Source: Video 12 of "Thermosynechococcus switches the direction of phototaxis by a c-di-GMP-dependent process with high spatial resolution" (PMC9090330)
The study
The authors film live cells of the thermophilic cyanobacterium Thermosynechococcus vulcanus on glass, on a microscope stage heated to 45°C. They shine coloured LED light from the side and test how light colour, photoreceptors and type IV pili affect cell movement.

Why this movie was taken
It is one of three close-up movies (with Videos 13 and 14) of individual moving units, either single cells or small groups, under the same kind of light. This one is of a microcolony, the authors' word for a small aggregate of cells seen under the microscope. Wild-type cells, no fluorescent marker; single greyscale panel. Green and blue light together come from the right side of the movie; when they were switched on relative to the clock is not stated. In the phototaxis set-up, cells are viewed with near-infrared light (about 850 nm) and recorded at 1 s resolution. Area 117 × 88 µm (about 0.29 µm per pixel). The printed clock runs from 00:00 to 01:15, apparently min:s.

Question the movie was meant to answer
Does a microcolony move under lateral green and blue light, and if so, how and in which direction relative to the light?

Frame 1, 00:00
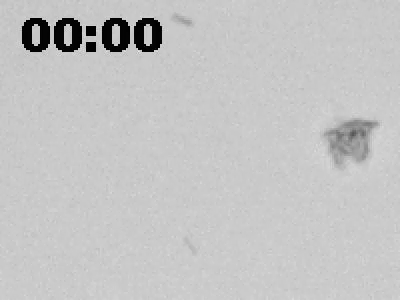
The actors are rod-shaped *Thermosynechococcus* cells, working either alone or bound together in a microcolony. Here about 16 µm of clumped cells, with rod ends jutting from the margin, sit on the side of the field nearest the lamp, while two isolated rods, each roughly 6 µm long, lie well away from it.

In rod-shaped cyanobacteria of this kind, type IV pili extend from the cell poles, stick to the surface and retract, pulling the cell along; there are no flagella. Light direction and colour bias where the pili act. Cyanobacteriochrome photoreceptors in *Thermosynechococcus* sense blue and green light and adjust cyclic-di-GMP, a messenger that also controls cell aggregation. The 850 nm viewing light probably excites these receptors little, so the lateral green and blue light should be the main directional cue.

A microcolony poses an extra problem, because many cells with differently oriented poles must produce one net pull. The test is whether it travels as a unit, and toward or away from the lamp.

At this moment the group is cohesive but irregular, with overlapping, darker cells in its middle, so it may be more than one layer thick. One frame cannot show whether it is already moving or whether the light is on.

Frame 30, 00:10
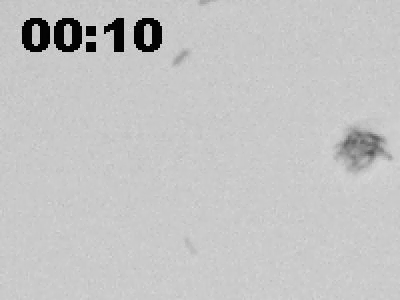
The microcolony takes a single short step toward the lamp as one cohesive body, which is what pili tugging and then losing or changing their grip would produce. It holds its place to within about 1.5 µm for 5 s, gains about 4 µm between 5 and 8 s while shifting roughly 3 µm toward the fixed rod's side, then stalls. During the step its rods re-pack: the straight row along one margin breaks up, and the group becomes rounder and darker, probably because cells pile on top of one another. Pulling by differently oriented cells could both rearrange and move it, but one step does not establish phototaxis.

A nearby single rod tips up until it is seen nearly end-on at 3 s, then lies flat again, pointing another way. Pole-anchored pili could cause this. It travels about 9 µm lampward, then gives that back by 8-10 s while also moving sideways. The other isolated rod stays put, so stage drift does not explain these movements; if it is stuck to the glass, it cannot exclude bulk flow. A further rod reaches in over the field's margin at 4 s.

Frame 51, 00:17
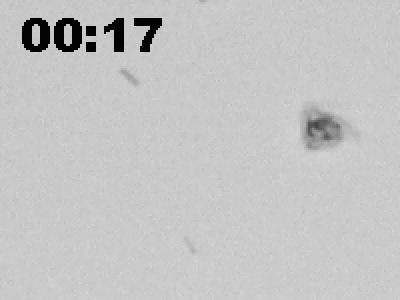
The microcolony reverses and is now pulled away from the lamp, travelling as one body about 11-12 µm down the light axis and 5-6 µm sideways. It gains roughly 4 µm by 12 s, pauses until about 15 s, then jumps about 7 µm by 17 s, nearly all of it in the last second. Such bursts suggest that several cells' pili win a tug-of-war together and then have to regrip. A rod on the lamp-facing margin trails like a tail, while the group compacts into a darker core with a blurred fringe, so some cells have probably lifted or rolled over others.

The nearby mobile rod also heads away, covering about 13 µm of the light axis after 13 s. It is nearly end-on at 14 s and still strongly tilted at 15 s, then lies flat, so travel does not require the rod to lie along the glass. The other isolated rod still has not moved, which excludes stage drift but not flow past a stuck cell. The shared direction fits negative phototaxis, and the earlier lampward step now looks like wandering or a response before the light took hold.

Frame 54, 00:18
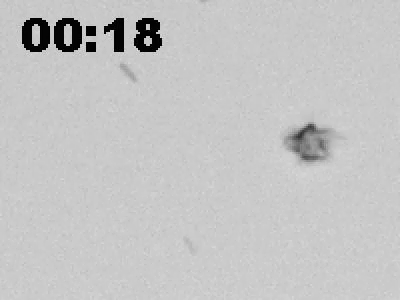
The microcolony keeps being pulled away from the lamp, with no pause to regrip after the last jump. In about 1 s it gains roughly 4 µm down the light axis and 4 µm sideways, still as one body. Its blunt far-side face is now a tapered point, as expected if pili of a few leading cells drag the rest along. The rod trailing on the lamp side stays attached and swings closer to the travel axis, so it is probably passive cargo.

In gonococci, pili retract at about 1-2 µm/s (PMC3691265), and speed depends only weakly on how many filaments are engaged (PMC4449605). A step this fast, more than 5 µm/s overall, probably needs either quicker retraction at 45°C or a sudden slip as opposing pili let go. The dark core has opened into a ring of dark edges, so cells may have rolled or refocused.

The mobile single rod shifts only about 1 µm, sideways in the opposite sense, which argues against flow carrying both; the other rod stays put.

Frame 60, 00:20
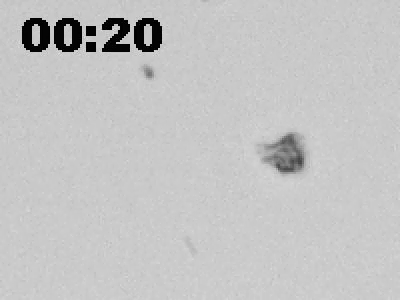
The microcolony continues away from the lamp as one body, but its pull is weakening and straightening. It gains roughly 4 µm down the light axis and 3-4 µm sideways by 19 s, then only 2-2.5 µm, almost purely along the axis, by 20 s. Two or so rods now splay forward like fingers from the leading face, while the lamp-facing edge has smoothed and the trailing rod no longer sticks out, so it has probably been drawn in or tilted up. This asymmetry supports traction by outward-pointing leading cells, whose pili (not visible here) probably anchor ahead and haul the cluster.

The mobile single rod instead swings nearly parallel to the light axis by 19 s, then stands steeply tilted at 20 s near where its lampward pole lay. Much of its roughly 6 µm lampward shift is therefore probably pivoting about that pole. Its opposite motion weakens the earlier hint of a shared avoidance response, but also argues against flow carrying the microcolony. The other rod stays fixed.

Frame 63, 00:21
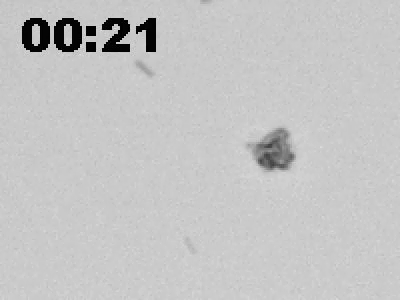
The microcolony keeps hauling itself away from the lamp as one body, and its pull picks up again instead of fading. It gains 3-4 µm down the light axis, against little more than 2 µm in the previous second, with about 1 µm sideways. The two leading fingers give way to one short projection as the mass fills in behind it and the lamp-facing edge turns knobbly. Leading cells are probably absorbed as the others are pulled up to them, so the lead may pass between cells instead of belonging to fixed pullers. Rolling of the whole cluster could look similar.

The mobile single rod tips back down from its steep tilt to lie flat, its lampward end close to where it had stood and its other end pointing obliquely away from the lamp. This supports pivoting about one attached pole, so its roughly 1 µm shift says little about phototaxis. The other isolated rod remains fixed.

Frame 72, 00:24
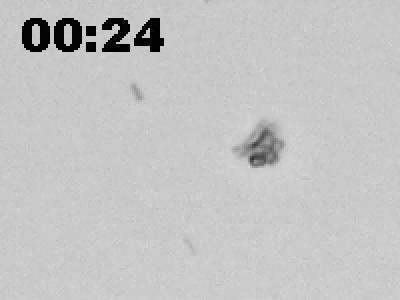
The microcolony keeps retreating from the lamp as one body, but its pull falters and then partly recovers. It gains under 1 µm by 22 s and about 1.4 µm in each of the next two seconds, with 1-1.5 µm of sideways drift. During the slow second its margin is drawn into points on the leading, lamp-facing and lateral sides. This suggests that opposing pili were stretching it, although reorienting cells could look the same. As speed returns, several rods fan out at the leading face, probably recruiting more forward pull. At its edge, a bright-centred ring at 23 s lengthens into an oval by 24 s, possibly an end-on rod tipping over, which would mean that cells turn individually while the group holds together.

The mobile single rod now truly travels rather than just pivoting. It moves about 7 µm, mostly across the light axis at roughly 2 µm/s, swings into line with that path, then foreshortens as it tilts. Its retreat of only about 2 µm is weak evidence of phototaxis. The other rod stays fixed.

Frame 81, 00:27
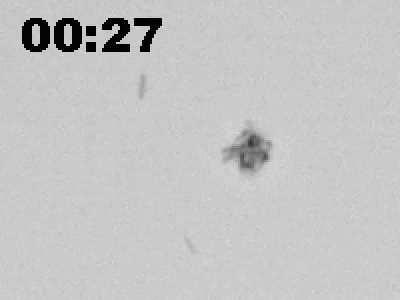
The microcolony keeps pulling itself away from the lamp, still as one body and still unevenly. It gains only about 0.7 µm in each of the next two seconds, then nearly 2 µm by 27 s, with 1-2 µm of sideways drift in total. The leading rods narrow to a point and blur during the slow phase, then splay into a sharp fork as speed returns. That fits forward cells regaining grip, though the pairing is only a correlation. The oval at the margin does not resolve into a flat rod. It darkens and merges into the body, so my reading of one rod tipping over is doubtful, and several overlapping cells re-packing is as likely.

The mobile single rod is pivoting again. One pole stays within about 1 µm while the free end swings toward the lamp by 25 s and back by 26 s, probably on pili anchored at or near that pole. Its roughly 2 µm net lampward shift therefore says little about phototaxis. The other rod stays fixed.

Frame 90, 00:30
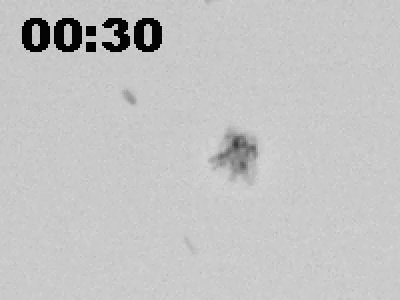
The microcolony keeps pulling away from the lamp as one body, still in uneven steps: about 1 µm by 28 s, barely half that by 29 s, then roughly 2 µm by 30 s, with about 1 µm of total sideways drift. The forked leading rods persist through the slow second, which weakens my pairing of splaying with regained grip; attachment of their pili may change without visible reorientation. Meanwhile one flank loosens: its dark-edged ring breaks up and rod ends spread 2-3 µm outward, first as a pale flare, then as separate tips. Sideways-pointing cells may be pulling there, but the small drift suggests that they mainly stretch the group; passive unpacking or tilting could look similar.

The mobile single rod first shifts about 2 µm lampward, then swings, tilts and travels away, netting roughly 4 µm of retreat and 3 µm sideways. Both ends relocate, so this is more than pivoting, but one rod that reverses so often remains weak evidence of phototaxis. The other rod stays fixed.

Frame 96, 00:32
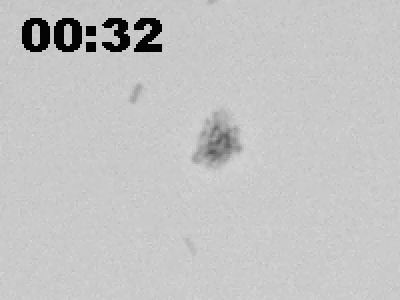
The microcolony is still being pulled away from the lamp, but in the second step its traction turns strongly sideways. It retreats nearly 3 µm by 31 s with little sideways shift, then almost 3 µm more by 32 s while also lurching about 3 µm (its edges 4-5 µm) toward the side where the mobile rod lies. The flank that had spread toward the fixed rod narrows to one pale projection, then is drawn in as the opposite flank tapers into a blurred tip. Its cells probably lost grip, letting opposing pili win; rolling could also explain the swap. The parallel leading rods shrink to a short corner, so puller positions keep changing, while light biases only the average heading.

The mobile rod travels about 5-6 µm across the light axis, then roughly 7 µm back, reorienting, with about 2 µm net lampward shift. Its return matches the colony's sideways lurch, so brief local flow is possible, though its earlier opposite run does not fit that. The other rod stays fixed, which excludes stage drift but not flow.

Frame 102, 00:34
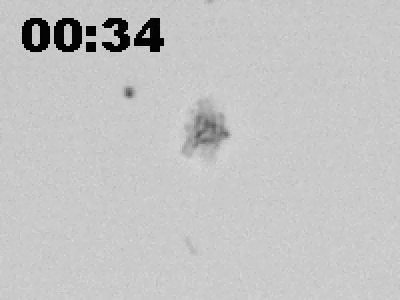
The microcolony keeps retreating from the lamp on an increasingly oblique course: it gains about 2 µm in the first second but only about 1 µm in the second, while drifting 1.7 µm toward the mobile rod's side in each. The sideways pull has eased since the lurch without vanishing, and by 34 s it outweighs the retreat. The same landmarks persist through the first second, namely a rod at the leading corner, a tapered flank and a pointed lamp-side tip, so cell positions do not always shuffle from second to second. The leading rod extends further outward, yet points obliquely away from the drift. The path runs between this corner and the blurred flank, as expected if travel is the sum of competing pulls, not one leader's heading. By 34 s, the core outlines have changed and a pale fringe spreads on the opposite flank, probably through re-packing or tilting.

The mobile rod moves about 2.5 µm sideways, then stands end-on near its far-from-lamp pole. It probably pivots there, so its roughly 2 µm apparent retreat is weak evidence of phototaxis. The other rod stays fixed.

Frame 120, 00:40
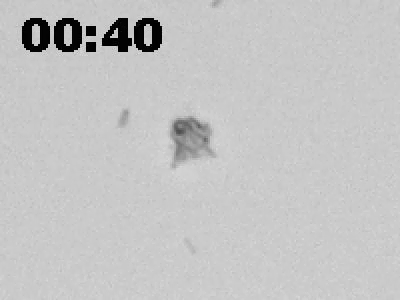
The microcolony's sideways pull reverses while its retreat from the lamp stumbles: it gains about 1.5 µm in the first second, stalls or slips slightly lampward until 37 s, then resumes, netting about 5 µm. Drift toward the mobile rod's side continues for 2 s, then becomes a 5 µm move toward the fixed rod's side, fastest at 37-38 s. Before and during that switch, the flank fringe disappears and the oblique leading-corner rod sharpens, joined by a second leg on the lamp side. Both legs splay toward the new sideways course. Probably pili on the old flank let go and those on the legs won, though rolling could also expose the legs. By 40 s, parallel rods and a dark ring show in a more compact body.

The mobile rod repeatedly tips and reorients, netting about 8 µm the same sideways way but only 1-2 µm of retreat. It moves slightly the opposite way during the colony's fastest second, which argues against shared flow. The other isolated rod stays fixed, and the rod that entered over the field's margin at 4 s still just reaches in, showing no retreat.

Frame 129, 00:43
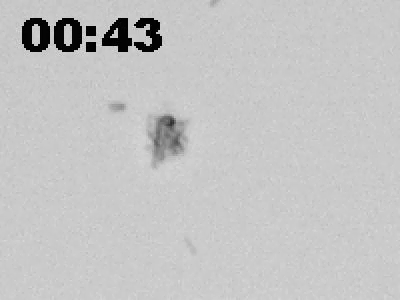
The microcolony's pull swings back onto the light axis. It retreats from the lamp as one body at a fairly even 2-2.5 µm per second, about 7 µm in all, with under 1 µm of sideways drift. The leading-corner leg still points toward the fixed rod's side, yet the group no longer heads that way, so I leaned too heavily on protruding legs as a guide to pulling direction. Its pili may have let go, or be balanced by pulls elsewhere. Meanwhile the lamp-side leg is lost into the body by 42 s, a pale fringe spreads along the leading face, and a bright-centred ring appears on the far flank, then darkens by 43 s. Cells are probably tilting and re-packing during travel, which need not interrupt net traction.

The mobile rod stands end-on at 41 s, then lies flat with its lampward pole almost where it stood, and that pole stays within about 1 µm through 43 s. Its roughly 2 µm retreat is therefore mostly pivoting. The other rod stays fixed.

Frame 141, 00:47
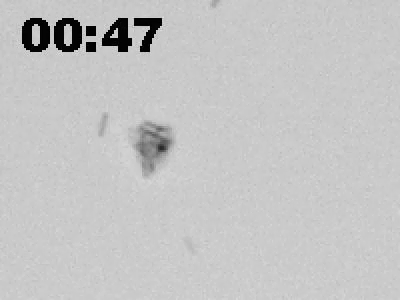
The microcolony's retreat from the lamp slows and its pull turns sideways. It gains nearly 2 µm by 44 s and about 1 µm more by 45 s, then only about 0.5 µm in each remaining second, while a roughly 3 µm shift toward the fixed rod's side comes almost entirely in the last. Until 45 s the leg's tip stays within about 2 µm as the body passes it, so it no longer marks the leading corner; its pili may have been holding on. The late shift then follows the leg's axis, so this leg may be pulling again. On the opposite flank a bright-centred ring, probably an end-on rod, gives way to parallel rods, consistent with tilting or re-packing.

The mobile rod flattens, swings across the light axis, then moves roughly 3.5 µm away in the last second, almost broadside. Both ends shift together, so this is travel rather than pivoting. This species is known to move perpendicular to its long axis by using pili asymmetrically at both poles (PMC12288463), and that probably happens here, on the side away from the lamp. This is its clearest sign of avoidance, though brief. The other rod stays fixed.

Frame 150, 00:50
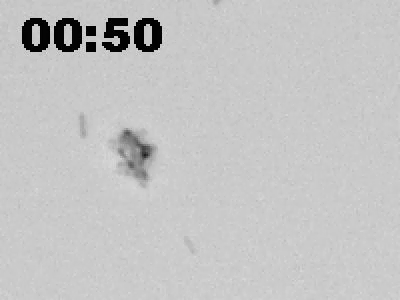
The microcolony's retreat from the lamp revives: it moves about 1 µm by 48 s, then roughly 2 µm in each following second, with about 2.5 µm of drift toward the fixed rod's side. The leg's tip nets only about 1 µm of retreat while the body moves some 5 µm, leaving it trailing on the lamp side. It may still contribute sideways pull, but cells elsewhere must drive the retreat. A dark spot on the lamp-facing flank persists throughout, while by 50 s the parallel rods disappear and the core opens around a bright centre, so re-packing is probably local.

The mobile rod extends its broadside retreat by about 6 µm at 1.5-2.5 µm per second. Both ends advance, unequally enough to turn it slightly, strengthening the case for avoidance. It keeps nearly the same lead over the colony, as separate responses to light could produce. Local flow or an unseen tether remains possible; the still-fixed rod, if firmly attached, excludes neither.

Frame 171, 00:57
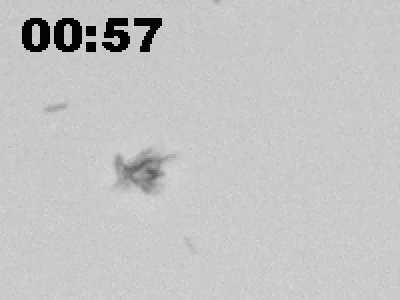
The microcolony's retreat from the lamp stalls in two lampward slips, and its net motion is now mainly sideways. It slips about 3 µm lampward by 52 s, regains nearly all of that by 54 s, then slips about 3 µm again by 56 s and recovers half, ending 1-2 µm nearer the lamp and about 5 µm toward the fixed rod's side, mostly after 53 s. Its cells re-pack heavily: straight rods fan across the body, then a sharp dark-edged ring appears at the flank by 54 s and is replaced there by a projecting rod at 55 s. This is probably one cell tipping from end-on to flat. The projection, which appears as the second slip begins, then swings lampward as a thin arm, while opposite prongs spread on the far side. Opposing pili may therefore be stretching the group and cancelling its retreat, though passive rolling could also expose these rods.

The mobile rod, often tilted, retreats unevenly by about 8 µm and moves 5 µm sideways, opposite to the colony on both axes. That weakens the shared flow or tether I left open and supports independent pulling. The other rod stays fixed.

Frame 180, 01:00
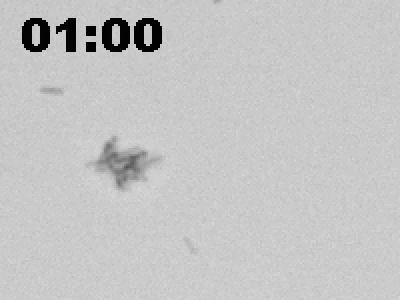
The microcolony escapes its stall and is pulled away from the lamp again as one body. It gains nearly 2 µm by 58 s, 2.5 µm by 59 s and about 1 µm more by 60 s. Its sideways pull also flips: it shifts about 2 µm toward the fixed rod's side, then 4-5 µm back toward the mobile rod's side. Between 58 and 59 s a flank leg lengthens toward the mobile rod and a thin spike extends from the leading face, just before or during pulls in those directions, so outward cells there probably gained grip.

A lamp-side arm persists but swings sideways as the body retreats, so it is no proof of the opposing pull I proposed for the stall; it may be passive. The group lengthens from roughly 18 to 22 µm along the light axis, through stretching or unpacking.

The mobile rod moves about 5 µm sideways between 58 and 59 s, before most of the colony's similar shift, with only 1-2 µm of retreat. The mismatched timing argues against shared flow. The other rod stays fixed.

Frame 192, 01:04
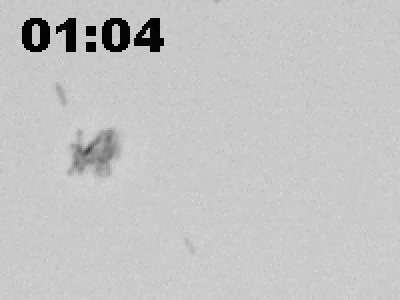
The microcolony keeps retreating from the lamp while its stretched rear catches up with its front. In the first second the lamp-facing edge advances about 3 µm but the leading edge barely moves; then both advance, the rear still faster. Overall the rear gains about 12 µm and the front 5-6 µm, so the group shortens from roughly 22 to 16 µm. The lamp-side arm breaks into prongs and is drawn in, supporting its role as passive cargo. Pili linking neighbouring cells may be shortening the group, though folding or tilting rods would also do so. A sharp dark line forms across the core, probably overlapping or aligned rods.

The colony also shifts about 3 µm toward the mobile rod, fastest in the last two seconds, while its flank leg travels along with it.

The mobile rod turns steeply toward the colony, mostly between 62 and 63 s. Its lampward pole creeps about 4 µm that way, so its 2-3 µm lampward shift is largely turning. The opposite light-axis motion argues against shared flow. The other rod stays fixed.

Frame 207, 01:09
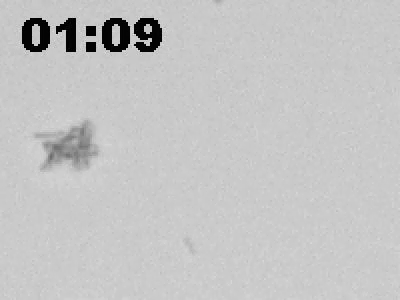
The microcolony keeps being pulled away from the lamp while the mobile rod closes in and, by 69 s, apparently docks. The group retreats only about 0.5 µm in the first second, then roughly 1.5-2.5 µm per second to 68 s, and slows to about 1 µm in the last: about 7 µm in all. Its sideways pull wavers by 2-3 µm, first toward the mobile rod, then back, then toward it again.

The rod crosses some 12 µm toward the colony, fastest at 65-66 s and 68-69 s. By 67-68 s a short leg from the flank nearly meets its pole. In the last second both partners move toward each other, and a rod, probably the same one, now lies against the flank along the light axis. Pili gripping a neighbour could reel them together, so the tether I had discounted becomes plausible at close range; chance collision and sticky surfaces remain possible. An oblique leading rod persists through this re-packing. The other rod stays fixed.

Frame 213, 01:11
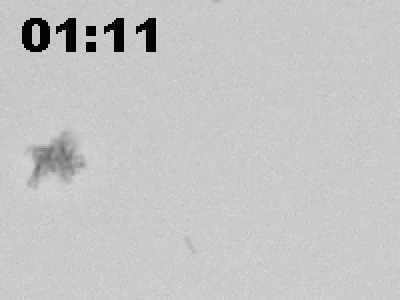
The microcolony keeps retreating from the lamp, now with its new passenger, while its sideways pull flips toward the fixed rod's side. It moves roughly 1.5 µm down the light axis in the first second and 2 µm in the next, with about 2 µm of sideways travel in each. The rod that came alongside moves with the group, and by 71 s the gap between them has closed and less of it projects. This supports true docking over a passing collision, probably through pili or sticky surfaces, although the rod is now hard to tell from its neighbours.

The oblique leading leg lengthens along the new course, its tip advancing about 6 µm, slightly ahead of the body. Its outward pole may be pulling, perhaps unopposed once the mutual approach ended, but legs have misled me before. The flank left behind pales and blurs, probably as cells tilt off the glass, and the core re-packs. The other rod stays fixed.

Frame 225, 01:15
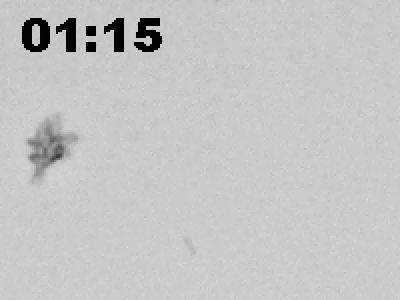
The microcolony's retreat from the lamp ends in a stall and a partial reversal. It gains nearly 5 µm by 73 s behind its oblique leading leg, lurches some 3 µm toward the side the mobile rod came from by 74 s, then slips lampward, netting only about 2 µm of retreat. In the last second the leg's tip swings about 7 µm lampward while the dark core edge and other projections turn the same way. The whole group thus rotates roughly 30-40° as one body. Its pili probably lost grip there, leaving off-centre pulls elsewhere to twist the group, though passive recoil is possible.

The docked rod can no longer be picked out. The other rod stays fixed.

Over the movie, the microcolony crosses most of the field away from the lamp in uneven, wandering steps. This supports collective negative phototaxis, but one colony without a light-off or reversed-light comparison cannot prove it.

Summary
A microcolony moves only if many differently oriented cells produce a net pull. In this species type IV pili emerge mainly at the cell poles (PMC12288463) and attach, retract and release, with photoreceptors biasing where they act. Pili are invisible here, so their role is inferred. The group started nearest the lamp, stepped about 4 µm toward it by 8 s, then reversed and retreated from about 10 s. It stayed cohesive and travelled about 88 µm down the light axis in 75 s, averaging 1.2 µm/s, in bursts (15-19 s) and stalls (35-37 s, 51-57 s), with a partial lampward slip at the end. Its winding path was about 155 µm, so only a little over half of its movement became retreat. Sideways excursions of up to about 12 µm nearly cancelled. Rods kept projecting, folding in and re-packing, as expected from shifting competition between pulls, although rolling could contribute. The mobile rod wandered, yet retreated about 37 µm by 57 s, then apparently joined the colony around 69 s. The other isolated rod stayed fixed, and a further rod at the field's margin showed no net retreat after 10 s.

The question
The microcolony clearly moves, as one body and away from the lamp: 00:00, 00:21, 00:34, 00:57 and 01:15 show it progressively farther down the light axis, finishing with almost no net sideways displacement. The mobile rod's net retreat by 00:57 agrees. The fixed rod rules out stage drift. Flow is unlikely because the colony's and mobile rod's second-by-second movements are uncorrelated on either axis.

This movie alone does not show that light caused the retreat, because lamp-on time is unstated and there is no dark or reversed-light period. The companion on-off movie (Video 6) supplies that control: microcolony-sized groups retreat at about 0.6-0.7 µm/s while the same green and blue light is on and hardly at all (under 0.1 µm/s) while it is off. Cells lacking the pilus extension motor PilB (Video 11, green light) stay dispersed and almost in place, which fits pilus-driven movement but was not tested under this light. The frames cannot identify the photoreceptor.

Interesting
1. The mobile rod repeatedly stands nearly end-on (3, 14, 20, 34, 38, 41 s), often near one pole's previous position. Upright walking on one pole is known in this species and is less directional (PMC12288463), and a standing cell in Video 14 still retreats overall. Here, standing could let a rod re-aim between runs; tipping is certain, that function a guess. Compare headings before and after each standing episode in many cells, with pili labelled.

2. The colony retreats faster than the mobile rod (about 61 versus 37 µm by 57 s), with sideways errors cancelling. In Video 6 large groups also retreat faster on average than small bodies under the light, though the small ones include stuck cells and are harder to track. In a model of gonococcal colonies without a light cue, more attached pili trap a colony in a tug-of-war and lower its motility (PMC8132470), so a speed gain would suggest that light aligns the pulls. Confidence is moderate that groups retreat faster, low on why. Track colonies of known size, and mix in pilus-less cells to test whether some ride as cargo.

3. The rod and colony approach each other before apparent docking (64-69 s), and the rod then travels with the group. Pili may reel in neighbours, or the cells may collide and stick. In Synechocystis, flocs still form without the retraction motor PilT1, suggesting that pili mainly adhere rather than pull there (PMC12288463). Approach is fairly certain; pilus tethering is speculative. Label pili, measure approach speed against separation, and alter c-di-GMP or surface adhesins to see whether recruitment changes.

